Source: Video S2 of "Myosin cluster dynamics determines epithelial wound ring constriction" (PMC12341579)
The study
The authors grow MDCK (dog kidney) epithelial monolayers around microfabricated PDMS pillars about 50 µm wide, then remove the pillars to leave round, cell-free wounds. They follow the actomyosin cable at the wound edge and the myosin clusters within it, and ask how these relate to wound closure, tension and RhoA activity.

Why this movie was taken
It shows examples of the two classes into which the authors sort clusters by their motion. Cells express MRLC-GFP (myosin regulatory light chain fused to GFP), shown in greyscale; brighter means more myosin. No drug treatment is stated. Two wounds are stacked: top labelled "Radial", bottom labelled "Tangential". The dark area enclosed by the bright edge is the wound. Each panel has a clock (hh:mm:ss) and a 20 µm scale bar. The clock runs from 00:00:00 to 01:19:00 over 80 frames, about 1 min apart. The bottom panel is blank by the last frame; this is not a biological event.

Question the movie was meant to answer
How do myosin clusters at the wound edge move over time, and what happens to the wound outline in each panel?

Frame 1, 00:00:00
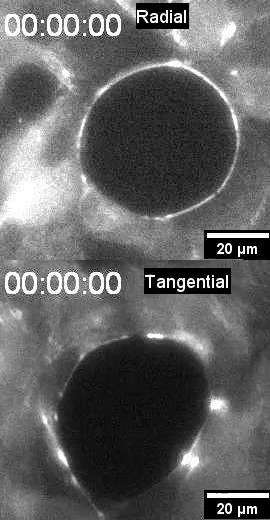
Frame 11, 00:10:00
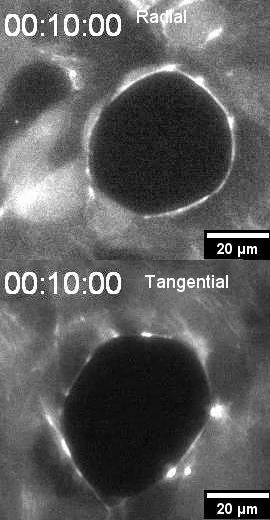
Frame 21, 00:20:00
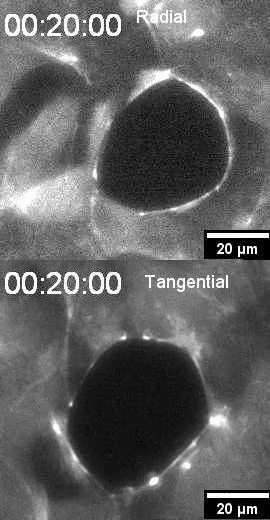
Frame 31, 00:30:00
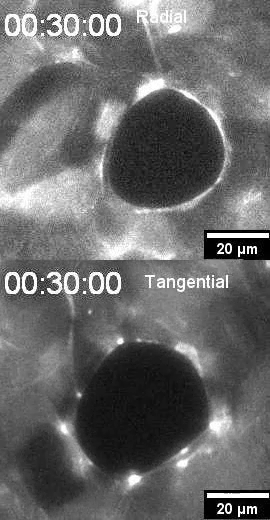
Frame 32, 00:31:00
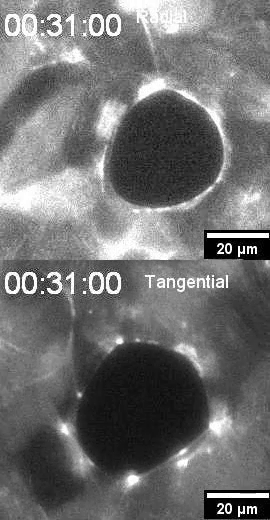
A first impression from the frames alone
Flanks that lose their even, thin cable advance about twice as far as flanks that keep it. By 42 min the top margin has moved in very roughly 13 µm and the left about 10 µm, against about 5-6 µm for the lower and right margins. The slow sides keep the smoothest, most continuous MRLC line. The fast sides replace it with broad wedges and gaps, and one upper-left stretch has almost no cable at 20-38 min. A continuous bright cable therefore does not mark the fastest local advance. Crawling, wedge contraction or weaker adhesion could drive the fast sides (inference). Drift of the surrounding tissue could contribute to the difference.

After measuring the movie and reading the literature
Lopsided wound closure, with no proven cable link
One wound in a kidney-cell sheet closed about three times faster from its top than from its bottom, and its most distinct myosin line lay on the slowest side, but ten other wounds showed no consistent link between cable and speed.

What could not be tested comes first: there is no tension, traction, adhesion or protrusion signal and no inhibitor, so no cause is established, and the detailed cable measurement rests on one wound.

That wound does close lopsidedly. Between 0 and 42 min the top and upper left move in about 12.7 µm, the left 11.0 and the upper right 10.6, against 6.4 on the right and about 4 at the bottom and lower right. Tissue far from the edge moved up or hardly at all while the wound centre moved down, so simple stage drift does not explain it, although deformation prevents an exact correction. Uniform shrinkage plus a centre shift of about 5 µm accounts for 97% of the variation around the ring. It looks like one ring closing off-centre.

The cable changes are partly as described. The upper-left line is distinct at first and gone by about 14-20 min, leaving a myosin band behind the edge; the lower-right line persists. The reader's modest statement holds here: the most distinct line, at lower right, lies on the slowest of eight sectors. Six of eight sectors fit the broader pairing of lost line with fast advance, and the upper right speeds up as its line fades.

The pairing is nevertheless weak. The lower left never has a separable line and is almost stationary for 20 min, though a bright cell behind it may hide a line. The left side is fast without losing one. The upper left moves fastest before and during its loss and slows afterwards. Allowing for autocorrelation around a ring, no raw test of prominence against advance is significant (p 0.53-0.92). In Video S1, off-centre closure appears in 9 of 10 wounds, but the low-cable half is faster in 6 and the high-cable half in 4, with equal means (4.9 and 5.0 µm, p=0.85). The resampled control shows this test could miss a modest effect. The Tangential panel leans against the reader and the unreliable Video S3 leans towards it; neither is significant.

Shared ring tension with uneven anchoring is my preferred inference; crawling on one flank remains possible.

In what was read and viewed, the source paper measures whole-ring speed and cluster class, not local speed or continuity. Fig 2, a different experiment, was read only as a caption. Anisotropic closure with discontinuous cables was already reported (PMC4309897), and local speed against cable and curvature in MDCK gaps was analysed in PMC4510701. I score it low.

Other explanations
1. Losing the cable is causally tied to faster advance. For: 6 of 8 sectors, upper-right timing, wider rims on fast sides (rho 0.66, p=0.15), negative sector correlation (n=8, p=0.21). Against: lower left, upper-left slowing after loss, circular-shift p 0.53-0.92, only 6 of 10 S1 wounds in that direction with p=0.85. About 15%.
2. Local crawling at top and upper left. For: a myosin band is left behind the advancing edge. Against: the authors chose 50 µm rings to exclude lamellipodial closure; no protrusion is seen, but MRLC would not show thin ones. Untested; about 20%.
3. Stage drift: measured tissue motion has the wrong vertical sign. About 5%.
4. Mosaic MRLC-GFP level, saturation (2-5% of pixels) or focus altering apparent cable distinctness. A bright cell behind the lower-left rim lowers its ratio, which also weakens that counterexample. This affects the cable measure, not edge speed; plausible.

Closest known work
PMC4309897 (opened), the nearest: gaps over non-adherent patches show discontinuous actin cables, then anisotropic closure with multicellular cables on one side and substrate-connected cables on the other. Same: off-centre closure with an uneven cable. Differs: keratinocytes, no matrix in the gap.
PMC4510701 (opened): MDCK gaps; edge velocity depends on curvature; uninterrupted cables on fast negative-curvature edges, discontinuous ones on slow protrusive edges. Same: local speed versus cable. Differs: shaped gaps, and opposite sign to the reader's pairing.
PMC7810754 (opened): discontinuous purse-strings with lamellipodia in apoptotic extrusion. Differs: extrusion.
PMC8126771 and PMC3053312 (search abstracts only, not opened): asymmetric neuropore closure; crawling closes MDCK wounds without purse strings.
Left as new: only the local numbers for one round MDCK wound.

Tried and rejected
The first mask sat inside the rim and was replaced by half-maximum edges. Rim/far-tissue ratio was distorted by wedges and bright cells; rim/near-behind was used. Chained landmarks were inconsistent. After removing the centre shift, brightness correlated positively with advance over frames 1-43 (rho 0.52, p=0.01), opposite to the reader; it is one of many tests and no sub-interval reached it. Curvature versus advance was rho 0.14, p=0.03, too weak to use. First S1 pass, 14 wounds: raw brightness median rho 0.16, p=0.30; residual ratio 0.09, p=0.10. Low-resolution control: resampling the main movie recovered advance and separated lower left from lower right, but resolved upper-left loss only weakly (1.77-1.95), so the S1 null is limited. Script failures: a check and part of a check.

